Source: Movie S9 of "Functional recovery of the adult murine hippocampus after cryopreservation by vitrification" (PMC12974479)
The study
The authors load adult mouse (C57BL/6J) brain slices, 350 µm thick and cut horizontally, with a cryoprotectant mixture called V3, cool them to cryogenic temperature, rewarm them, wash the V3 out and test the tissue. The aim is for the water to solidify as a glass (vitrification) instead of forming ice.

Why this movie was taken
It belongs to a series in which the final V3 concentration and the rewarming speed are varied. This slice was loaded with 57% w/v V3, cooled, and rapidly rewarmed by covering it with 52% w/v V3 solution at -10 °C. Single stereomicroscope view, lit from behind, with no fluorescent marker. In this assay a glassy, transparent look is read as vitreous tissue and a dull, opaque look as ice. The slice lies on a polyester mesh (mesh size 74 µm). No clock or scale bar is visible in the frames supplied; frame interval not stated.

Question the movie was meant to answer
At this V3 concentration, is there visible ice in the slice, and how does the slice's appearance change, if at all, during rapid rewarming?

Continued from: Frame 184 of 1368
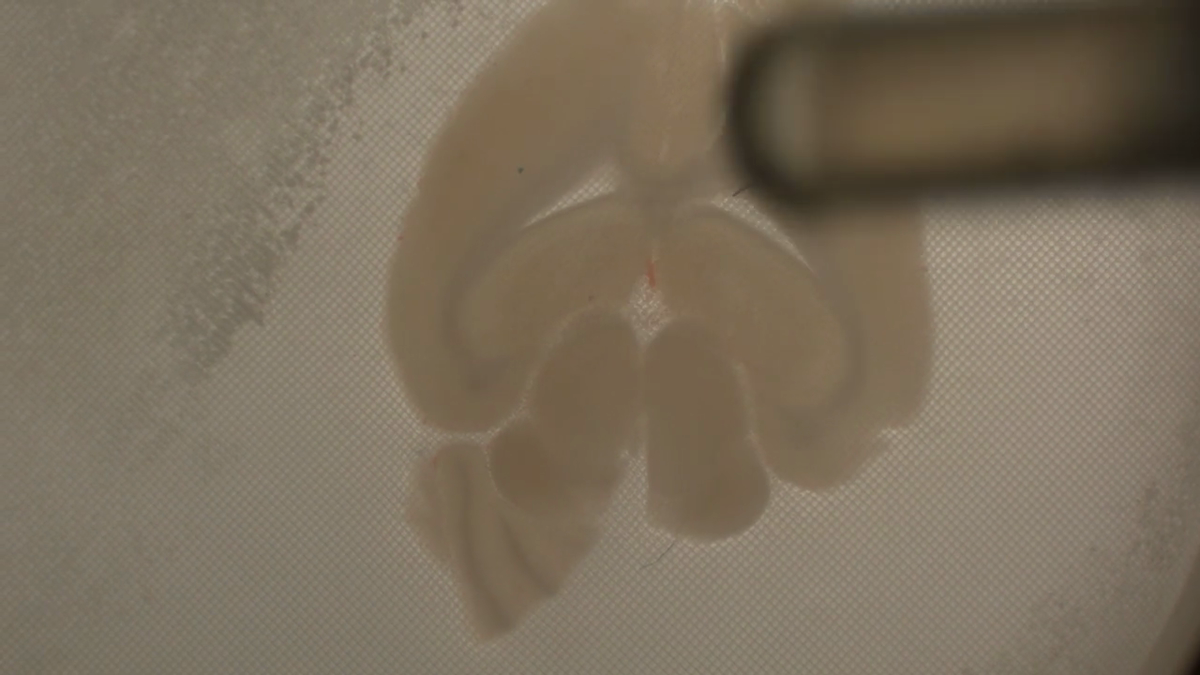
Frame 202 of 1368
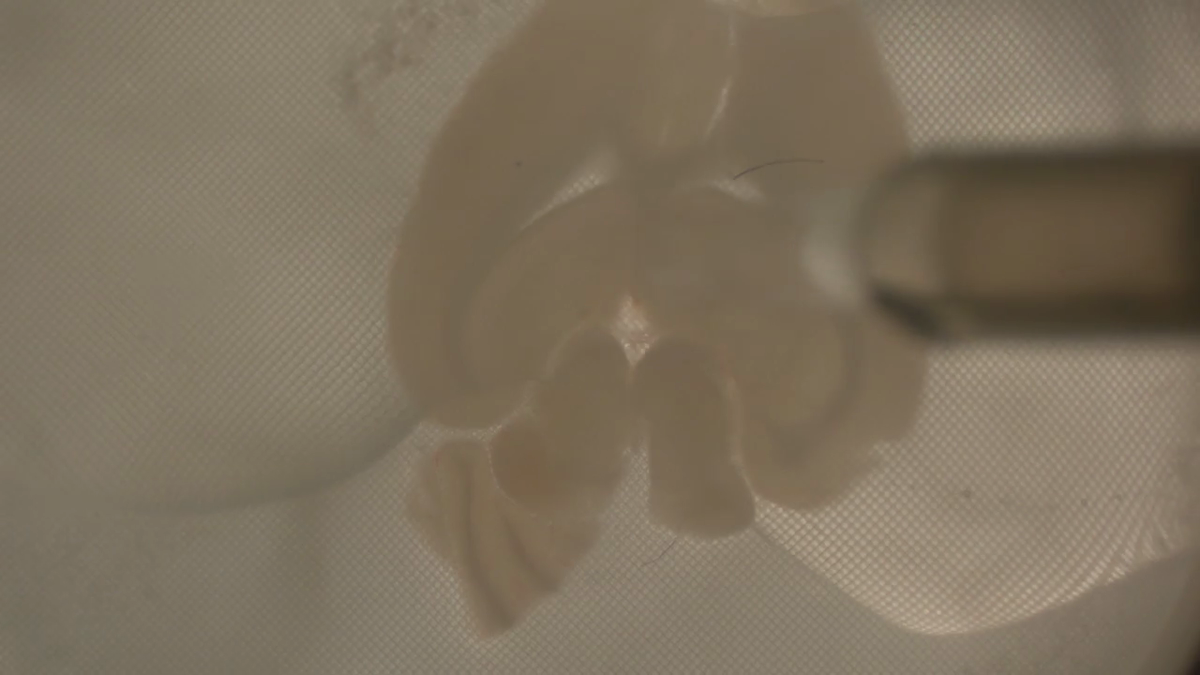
Rewarming by immersion has begun, and the slice shows no new ice in its first contact with liquid; instead its fine mottle fades where liquid lies over it. The tool is confirmed as a pipette: liquid, presumably the 52% V3 at -10 °C, swells at its tip, spreads beside the nearer hemisphere, then streams across both hippocampi to the far cortex, leaving a curved front on each side. The mottle is no longer evident in the frontal tissue or the far hippocampus, while the clefts beside the cerebellar piece, still outside the fronts, stay speckled. Sparse crystals may be melting or dissolving, or liquid may be wetting frost and a rough surface; the reduced contrast also helps to hide the mottle.

Heat should cross 350 µm of tissue in about a second, probably carrying the cortex and hippocampus quickly through the devitrification range. Both dull evenly along with the mesh, so refraction and mixing between cold and warmer solution explain this better than ice. Where the stream leaves the far cortex, the margin briefly appears drawn out to a point and then recovers; refraction in the stream fits this better than bending of rigid, cold tissue.

The granular deposit thins where liquid spreads, consistent with frost dissolving or washing away, but patches remain beyond the far cortex and near the rim.

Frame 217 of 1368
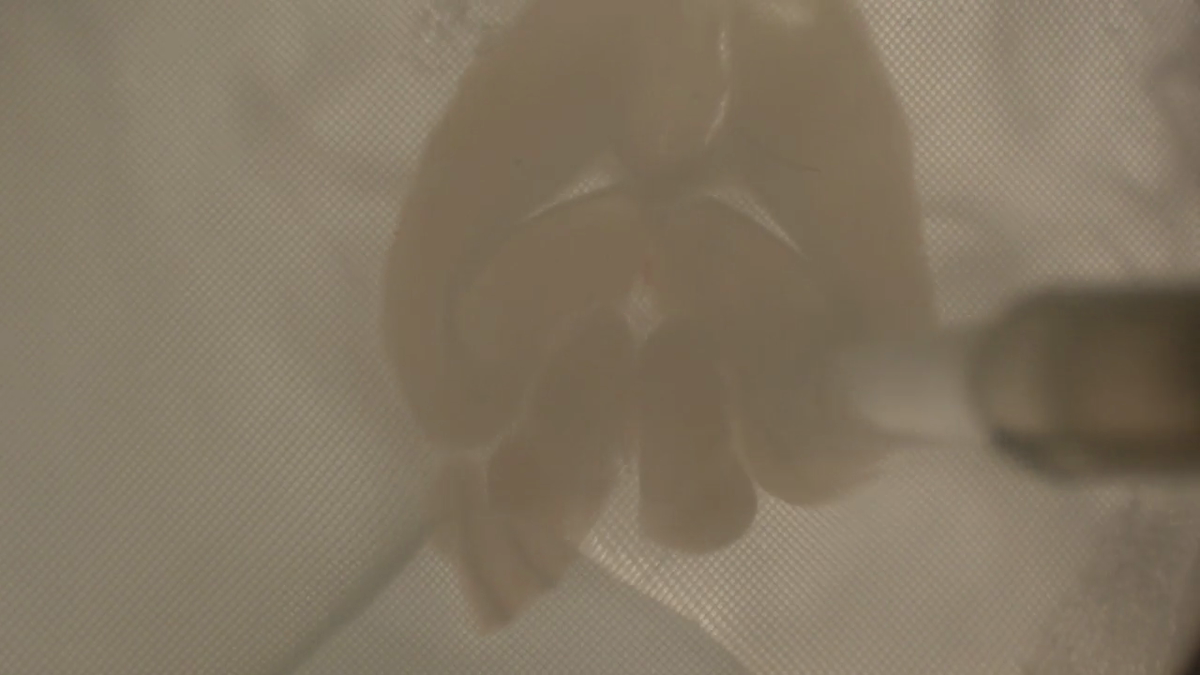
Rewarming now spreads backward through the brain, and the tissue still shows no lasting sign of new ice. As the flow eased early in this interval, the hippocampi, ventricle and reddish spot briefly regained contrast, yet the earlier fine mottle was missing and the mesh in the midline gap was a regular grid. Whatever broke up that light, sparse crystals or frost, had therefore gone or been wetted. Dense ice at these temperatures would be unlikely to clear so fast and then return, which strengthens the case that the broader dulling was optical, caused by moving, unevenly mixed V3.

The pipette then sends fresh liquid across the midbrain lobes, which dull in turn, followed by the hippocampi. The two fronts close in on the cerebellar piece, whose base is now reached and whose stripes fade while its tip probably remains outside. The lobes shift slightly against it, perhaps because the flow moves softened tissue, though refraction could also do this.

The even veil could hide fine devitrification ice, so still liquid is needed to judge. Granular patches remain beyond the cortex and behind the brain; some may be frost under the mesh.

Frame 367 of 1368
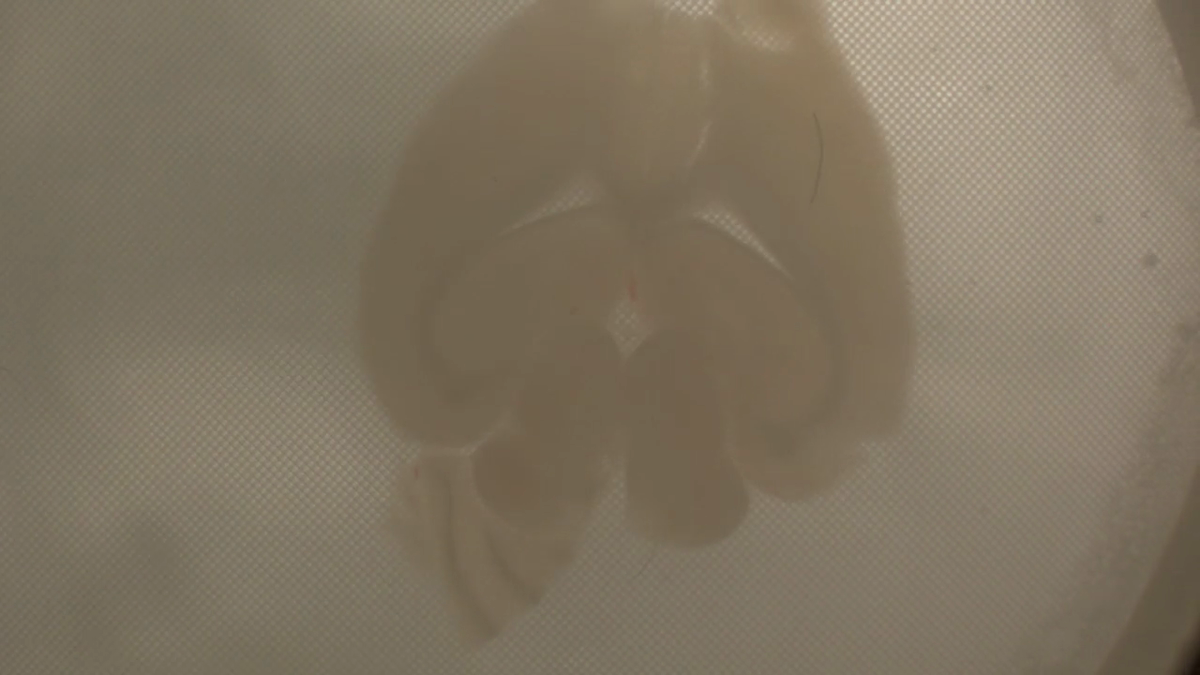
The whole slice is now immersed and has probably passed through most of its devitrification range without forming new visible ice. The pipette delivers a last swell of liquid over the nearer hippocampus and withdraws, and the fluid boundaries that skirted the cerebellar piece disappear. Cerebellar stripes, hippocampal white-matter bands and the reddish midline spot then regain contrast as the flow calms. The fine mottle does not return with them, and the mesh in the midline gap stays a regular grid.

A shadow crosses the farther hemisphere and later leaves both hippocampi evenly translucent, while similar shadows drift over bare mesh. This points to solution of uneven temperature or concentration rather than to ice, and probably explains the slight dulling that returns now. Fine ice that formed and melted beneath the earlier veil cannot be excluded.

The midbrain lobe and cerebellar piece seem to settle against each other and the bright cleft between them thins, perhaps because the tissue is now soft enough to move, though the veil also lowers its contrast. The brain's width barely changes, so there is no clear swelling from the more dilute 52% V3. Granular deposit persists near the holder rim.

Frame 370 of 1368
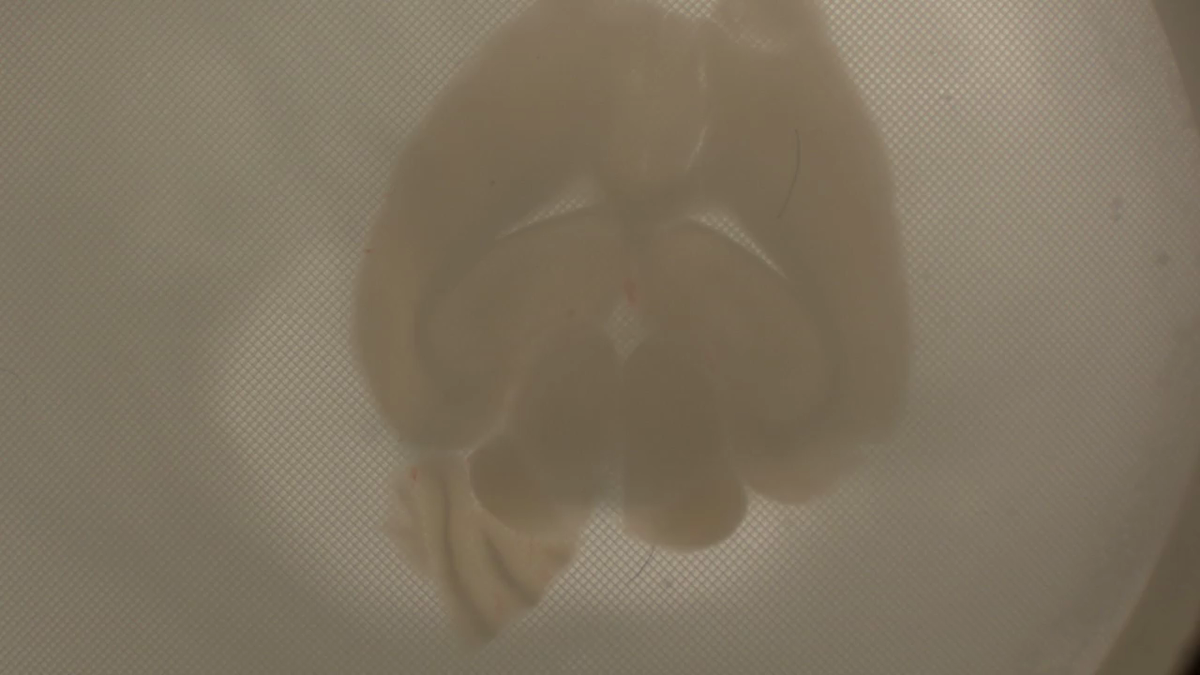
Rewarming continues without visible ice. The immersed tissue is now probably too warm to crystallise easily, so most of what changes is the liquid above it. Between two neighbouring views a brighter zone appears around the back of the slice, the fibre over the cortex turns and dark specks shift, far more than in the frames just before. The recording may therefore skip some time here, and the speed of this step should not be read as the speed of rewarming.

The edge of the bright zone runs from bare mesh onto the lateral cortex and around the cerebellar piece. A boundary that ignores the tissue margin fits mixing V3 of uneven temperature or concentration rather than ice. Inside it the cerebellar stripes and colliculus-like tips sharpen, while the hippocampi and frontal cortex stay under an even veil that also dulls the mesh beside them.

The brain barely moves, so the fibre and specks are probably carried by the flow above it. Brain outline and ventricular gaps are almost unchanged, so no osmotic swelling or shrinkage is evident yet. The granular deposit near the rim is fainter, perhaps because frost has melted or dissolved, though the veil could hide it.

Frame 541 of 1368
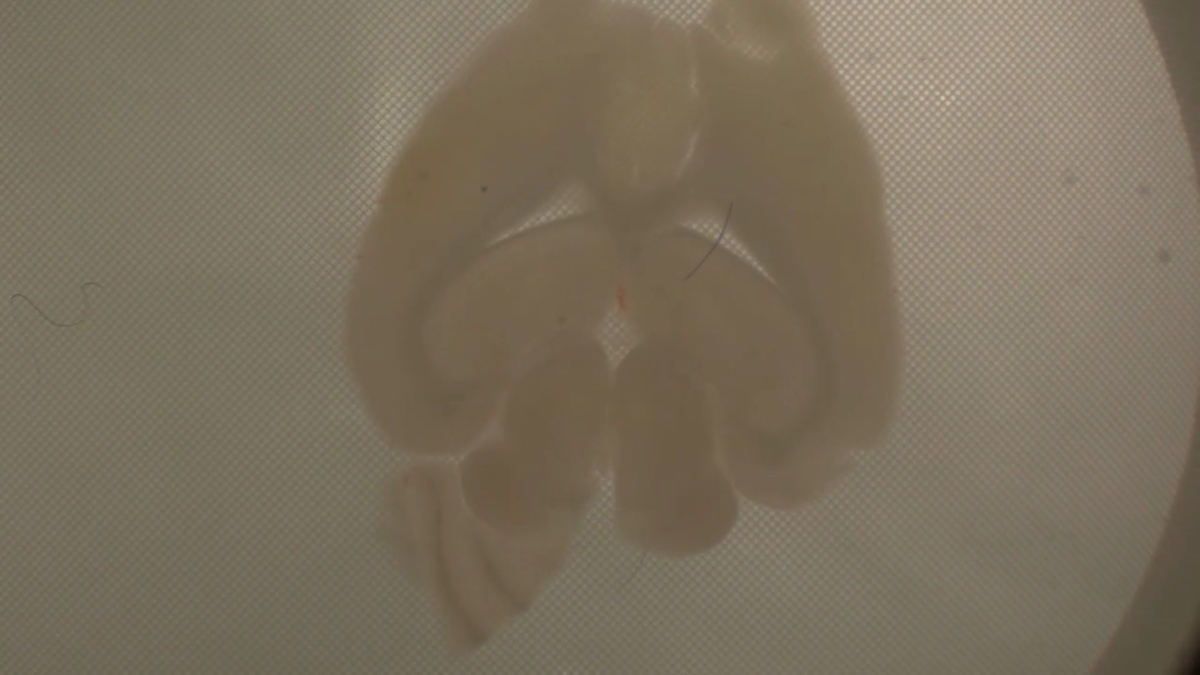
The slice stays free of visible ice as it warms further, and with the flow slowing its remaining dullness still looks optical. The bright zone around the cerebellar piece closes, reopens beside the cortex, stretches into a band and fades, while the tissue beneath keeps its structure. Such wandering patches fit mixing V3 layers, not ice. Hippocampal borders, the clefts around the midbrain lobes and the reddish spot then stand out better, whereas the cerebellar stripes dull again under the veil.

The granular deposit stays absent near the rim even where the mesh is clear, which strengthens the case that it melted or dissolved.

The slice drifts slightly as a whole, with almost the same width and ventricular gaps. Any water entering cells from the more dilute 52% V3 is therefore too little to see; high viscosity in the cold probably slows exchange, and V3 may be leaving too. Transparency cannot show whether membranes or synapses survived.

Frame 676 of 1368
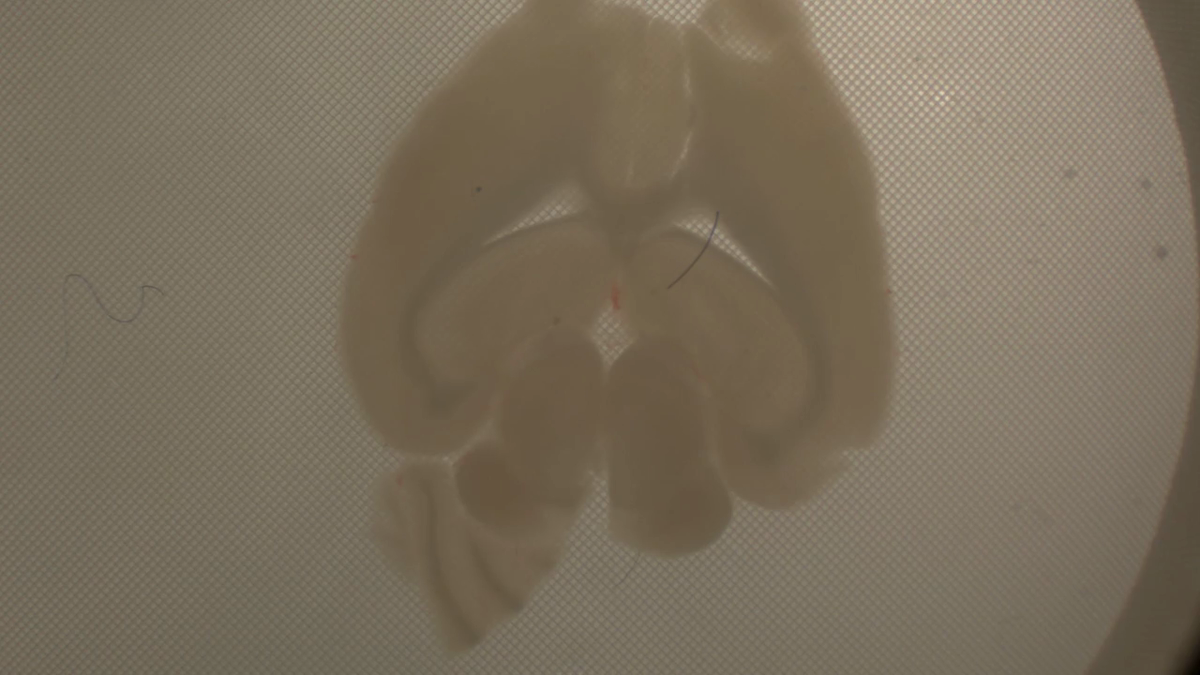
The slice and the V3 around it are probably approaching a common temperature, and the tissue emerges from the veil with no visible ice. The clearing is uneven: a faint rounded patch passes beside the cortex and the view dulls again partway through, before hippocampal borders, cerebellar stripes and the reddish spot sharpen. The bare mesh sharpens too, so mixing of V3 layers explains much of this. The mesh also begins to show faintly through the medial frontal tissue and the outer part of one hippocampus, where a mottle lay before immersion. Those places therefore no longer scramble the light, which fits the loss of sparse crystals or surface frost. The grey smudges at the hippocampal bends appear on both sides and are probably fibre tracts.

Mesh can now be made out through the pale patch at the front, which makes it a gap or very thin tissue and all but rules out the chalky ice I once could not exclude.

The slice drifts slightly, but brain width and ventricular gaps stay almost constant. Water and V3 exchange therefore still causes no visible swelling or shrinkage, although changes in individual cells would not show here.

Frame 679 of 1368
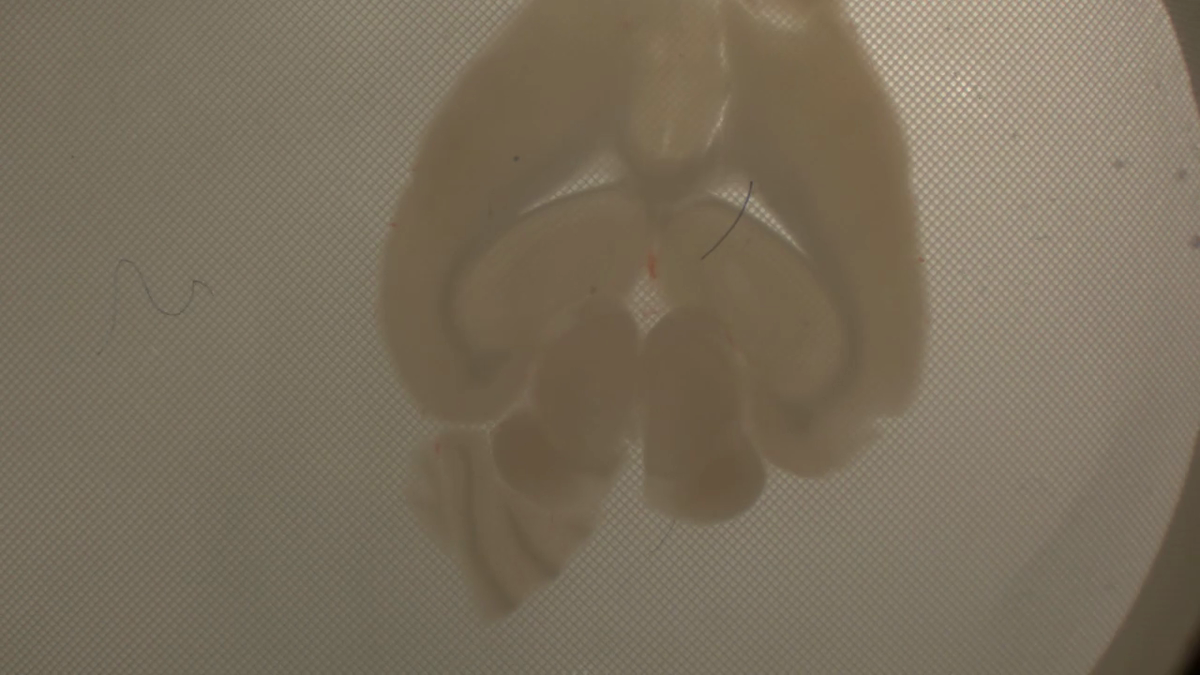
The slice shows no change in physical state over these three frames, so it remains free of visible ice. The holder is shifted and the brain travels with it as one piece: cortex, hippocampi, midbrain lobes, cerebellar piece and reddish spot keep their spacing, and brain width stays almost constant. Although the warmed tissue is probably soft enough to deform, this handling does not visibly bend or tear it.

The surrounding V3 behaves differently. The dark specks beyond the cortex and the curled fibre on the other side move along a different path from the brain, so they are probably suspended in liquid that is sliding over the slice. The fibre across the ventricle moves with the tissue and is probably stuck to it.

A grey zone over bare mesh near the rim is probably a liquid layer or shadow rather than ice. Hippocampal borders and the darker colliculus-like tips stand out slightly better, which fits shifting V3 above them rather than melting within the tissue.

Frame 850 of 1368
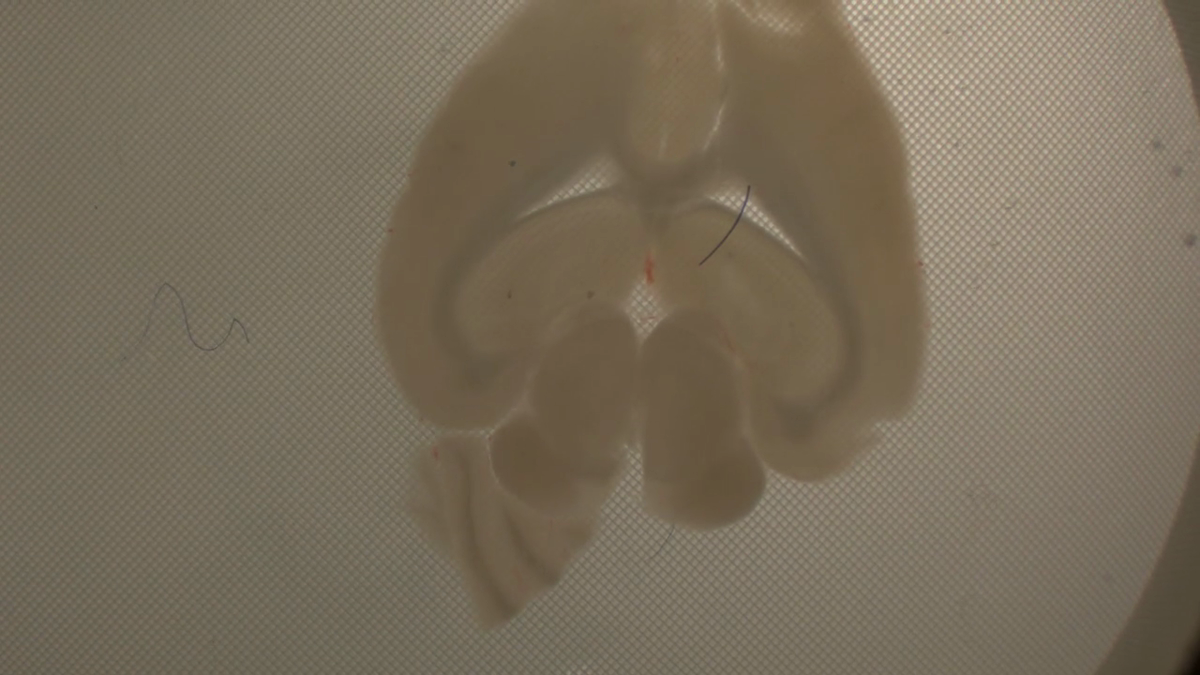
The slice is now probably close to the temperature of the V3 around it, and the tissue shows more detail with no sign of ice. The clearing is gradual and slightly uneven, but by the end the white-matter bands around both hippocampi, the colliculus-like tips and the clefts beside them stand out better. The mesh sharpens with them and the grey zone near the rim fades, so evening-out of the V3 above the slice explains this better than melting inside it.

Small reddish flecks become distinct at the base of the cerebellar piece, at the cortical margin and as fine threads in the midline gap. They are probably blood left in small vessels, revealed rather than newly released, since the midline spot deepens in place and no colour spreads from it.

The curled fibre and a speck over one hippocampus still drift, so the liquid has not fully settled. The brain shifts only slightly, and its near-constant width again shows no gross osmotic swelling or shrinkage.

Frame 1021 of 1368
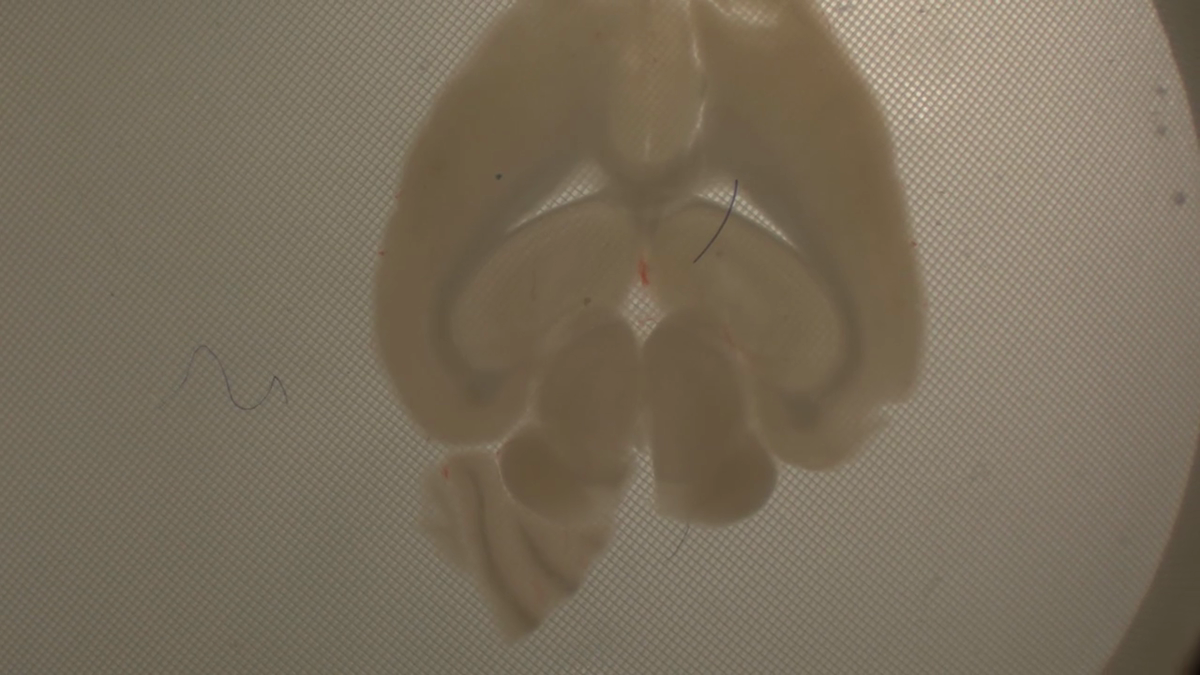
The warmed slice has settled into an ice-free state, and no region turns dull. The hippocampus on the side of the cerebellar piece clears a little further: the mesh shows about twice as strongly through it, while bare mesh beside the brain hardly changes and the opposite hippocampus stays as it was. A last thin layer of V3 above that hippocampus may be mixing away, or water and V3 may be evening out inside the tissue so that it scatters less. Cortex, colliculus-like lobes and cerebellar stripes hold the contrast they had regained. If the tissue is near -10 °C, it is probably above the melting point of such concentrated solutions, so transparency now says less about ice than it did during the first rewarming.

The brain turns slowly by about four degrees without bending, and the mesh and specks near the rim turn with it, so the holder probably rotates. The reddish flecks at the two cortical margins serve as natural landmarks, and their separation stays the same to within about 1%. This strengthens the case against gross osmotic swelling or shrinkage as V3 and water exchange, though it says nothing about individual cells.

The curled fibre still slides relative to the slice and a speck has left one hippocampus, so weak flow persists.

